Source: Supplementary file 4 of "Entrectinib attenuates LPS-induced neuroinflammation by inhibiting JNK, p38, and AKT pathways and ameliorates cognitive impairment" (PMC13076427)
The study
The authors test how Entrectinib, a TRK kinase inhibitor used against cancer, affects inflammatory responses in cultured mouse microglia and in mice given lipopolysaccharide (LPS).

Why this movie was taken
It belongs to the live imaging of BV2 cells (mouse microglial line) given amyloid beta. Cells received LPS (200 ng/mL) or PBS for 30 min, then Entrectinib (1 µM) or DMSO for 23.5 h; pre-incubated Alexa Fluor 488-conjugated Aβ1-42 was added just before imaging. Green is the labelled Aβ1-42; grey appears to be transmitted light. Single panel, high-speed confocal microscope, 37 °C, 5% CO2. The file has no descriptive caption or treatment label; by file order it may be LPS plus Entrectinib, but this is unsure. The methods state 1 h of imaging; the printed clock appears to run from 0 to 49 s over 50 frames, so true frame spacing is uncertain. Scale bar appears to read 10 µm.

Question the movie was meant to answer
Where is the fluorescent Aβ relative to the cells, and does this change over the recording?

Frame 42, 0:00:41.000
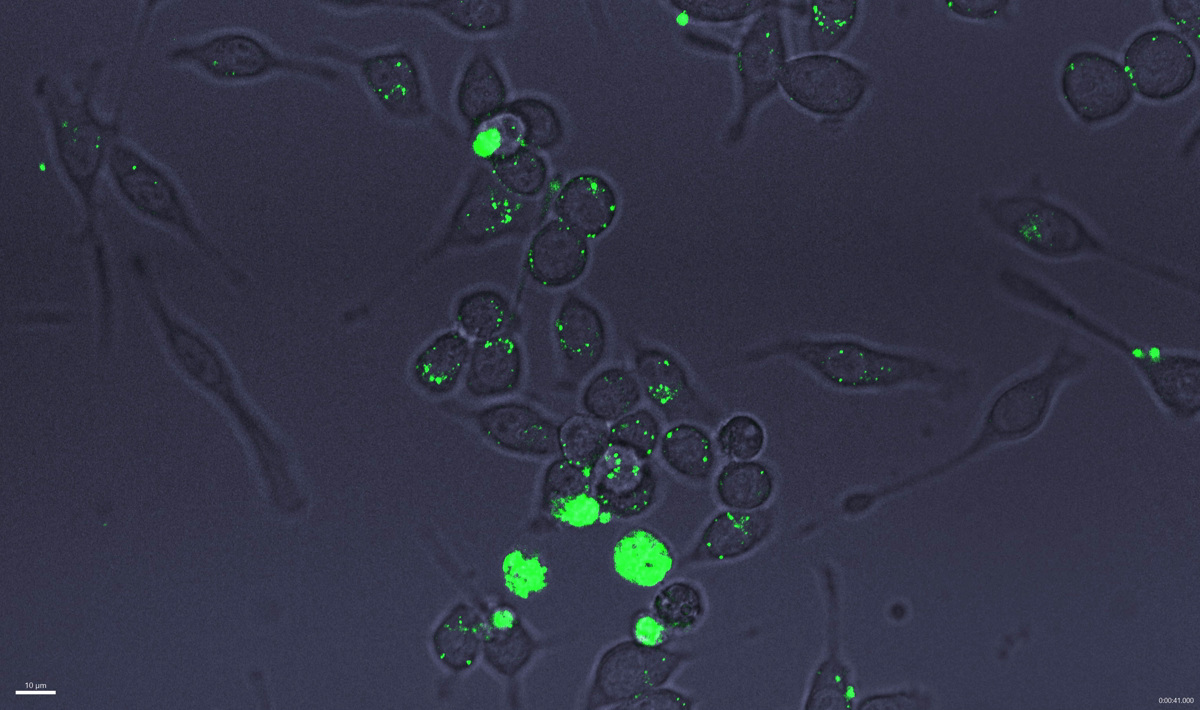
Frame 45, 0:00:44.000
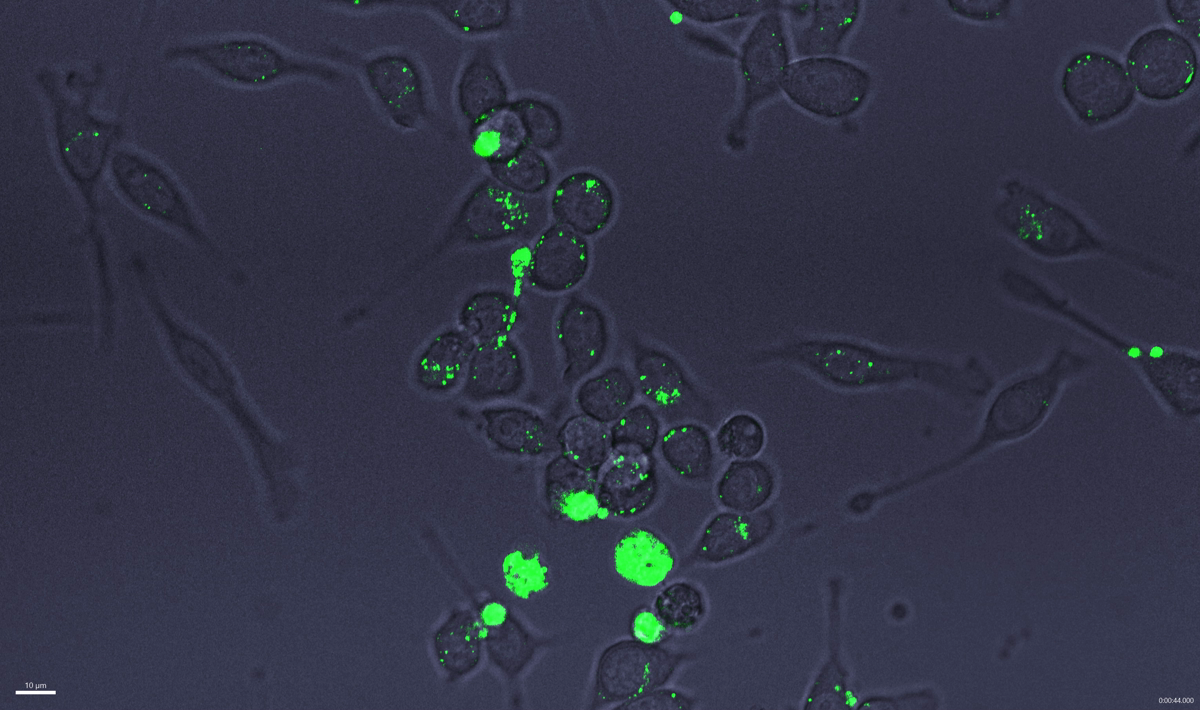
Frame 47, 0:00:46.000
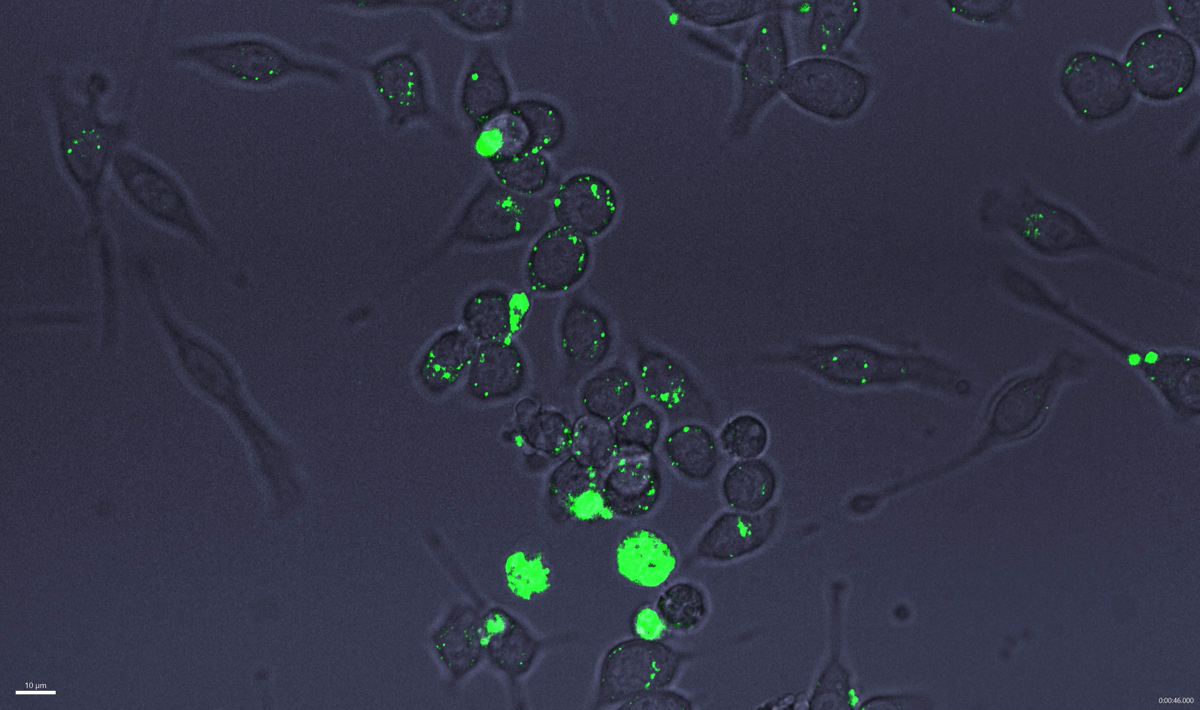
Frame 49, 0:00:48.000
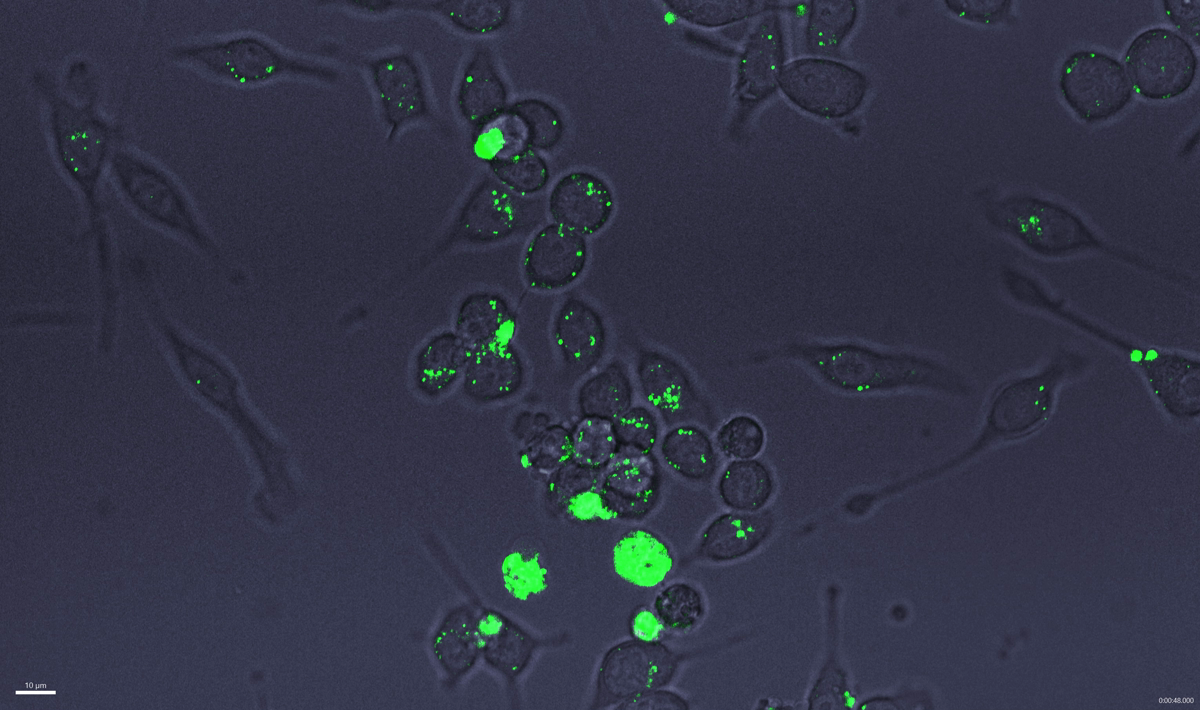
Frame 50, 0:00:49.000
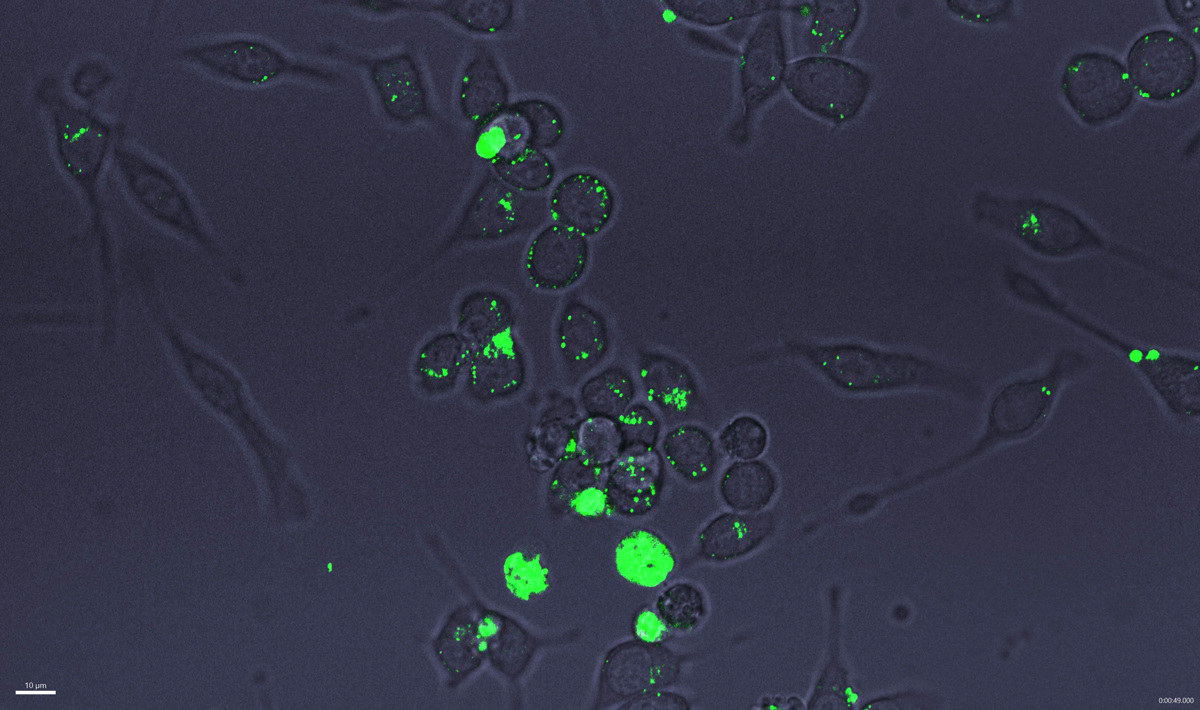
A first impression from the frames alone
A large Aβ clump travels along a pre-existing thin intercellular process and lodges between two cells. Seen: a fine process links the trio to the lower touching round cell from early frames. A dense Aβ clump with a tail is near its far end by frame 43. A chain of puncta reaches the trio in frame 44, then the clump moves the same way step by step. It slows at the upper cell's flank (frames 47-49) and is wedge-shaped in the notch between two cells at frame 50. Inference: steady direction and slowing at the cell body fit actin-driven pulling or surfing along a long-lived bridge. Known: microglia-like cells can form tunnelling-nanotube-like bridges that carry aggregates, and filopodia can reel in targets. It is unusual because nearly all other Aβ in the dish appears as small puncta over or at the edges of cells, without directed long-range travel. A loose strand settling or sliding passively remains possible.

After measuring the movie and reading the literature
A retracting cell tail brings amyloid inward
In one event, what looked like an amyloid clump travelling along a thread between two microglia is better explained as one cell drawing in its own long tail, about 59 µm in ten frames, with the clump on or in the tail's end.

This is one event. No z-stack, membrane label or inhibitor exists here, so mechanism is untested.

In a dish of BV2 microglia given fluorescent amyloid beta, a dense green clump appears late in the movie beside two round cells and moves to a group of three cells below. The first reader saw a clump travelling along a thread between cells. The movement is real; the bridge reading is not well supported.

Followed backwards in transmitted light, the thread lines up past the lower round cell with a dark, swollen end beyond it, in place for 40 frames. The stretch beside the round cells is partly hidden. Between frames 40 and 41 that end lets go. Its rear then moves 9.1, 7.9, 8.0, 6.7, 6.2, 6.1, 5.5, 5.2, 2.5 and 2.4 µm per frame, 58.8 µm nearly straight. The dark end moves first and its track runs into that of the clump; its old position is then bare. The clump stays at the rear and rounds up as the process shortens into the lower right cell. A cell drawing in its own tail with cargo fits best. Against a complete retraction, a faint thread may remain at the end, which a line profile did not confirm.

Where the amyloid was before is open. Tip green is near background to frame 40, then 3.7 and 37.7 units at frames 41 and 42. Local green area rises over frames 42-44 and then holds, and green appears along the whole process, which favours amyloid lifted into the imaging plane. A faint earlier haze does not help: early frames and a comparator give similar values. A strand caught as the tail let go remains quite possible. Whether the amyloid is inside the membrane cannot be told.

Of two tail retractions followed in this movie, one carried bright amyloid. Neither of the two other movies showed the event in the frames viewed; tails in one stayed out and the other shows a different uptake. The movie is unlabelled, so nothing can be said about Entrectinib.

Fig. 4 and the readable text report bulk internalised signal and no tails. The images of Suppl. Figs 8-9 could not be opened; their legends mention none. Microglia are already reported to bring α-synuclein back along processes to the soma. What is left as new is a single large amyloid load arriving with a whole long tail.

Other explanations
(a) Clump pulled or surfing along a fixed bridge (about 10%). For: a fine line reaches the lower round cell, its course beside that cell is partly hidden, and a faint thread may remain in frames 48-50. Against: a dark end beyond the cell moves first and leaves its place empty.
(b) A floating strand lands on the tip at frame 41-42 and triggers or joins the retraction (about 35%, compatible with retraction). For: bright green follows the start of movement, tip green was near background before, and clumps arrive from the medium elsewhere. Against: green rises along the whole process, and arrival must coincide with release within one or two frames.
(c) Settling or medium flow (about 4%). Against: neighbours do not move with it by eye, and the transmitted-light end moves along the same path.
(d) Nanotube transfer between cells (about 3%). Donor, acceptor and open ends are not resolved.
(e) Drift, splice or display artefact (<2%).

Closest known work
Nearest, opened in passages: PMC8527836. Microglia transfer α-synuclein through connections, then retract processes; cells that found no neighbour shuffled α-synuclein back to the soma (Fig S7E-F, Video S4). Fibrillar Aβ was exchanged at a much lower rate. Same: aggregate moves from a microglial process to its own soma. Left as new: a large Aβ clump arriving with retraction of a whole long BV2 tail; one event.
PMC3791455 (opened in passages): macrophage filopodia hold E. coli but did not move surface-bound ones; it cites Kress et al. 2007 (not opened) for filopodia pulling targets to the body. Same principle, different structure and cargo.
PMC6427835 (abstract only): microglial filopodia and lamellipodia engulf and retract to internalise myelin debris.
PMC10195781, PMC13121836 (abstracts only): nanotube transfer of α-synuclein between neuronal and microglial cells; transfer is not shown here.

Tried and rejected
Drift and duplicate checks were negative. The rear edge from the green kymograph was unusable because neighbouring puncta enter the band; replaced by object tracking. The automatic comparator-tail track jumped between body and tail, so its speeds are not used and its lack of green is backed only by the frames viewed. A line profile for a leftover thread was inconclusive. The sub-grey-level tip haze was rejected as evidence: early frames and the comparator give similar values. A green patch on a blebbing neighbour in frames 46-49 was rejected as a second case, since no tail can be followed. The large clump at the bottom edge is contact with a cell body, not tail transport.

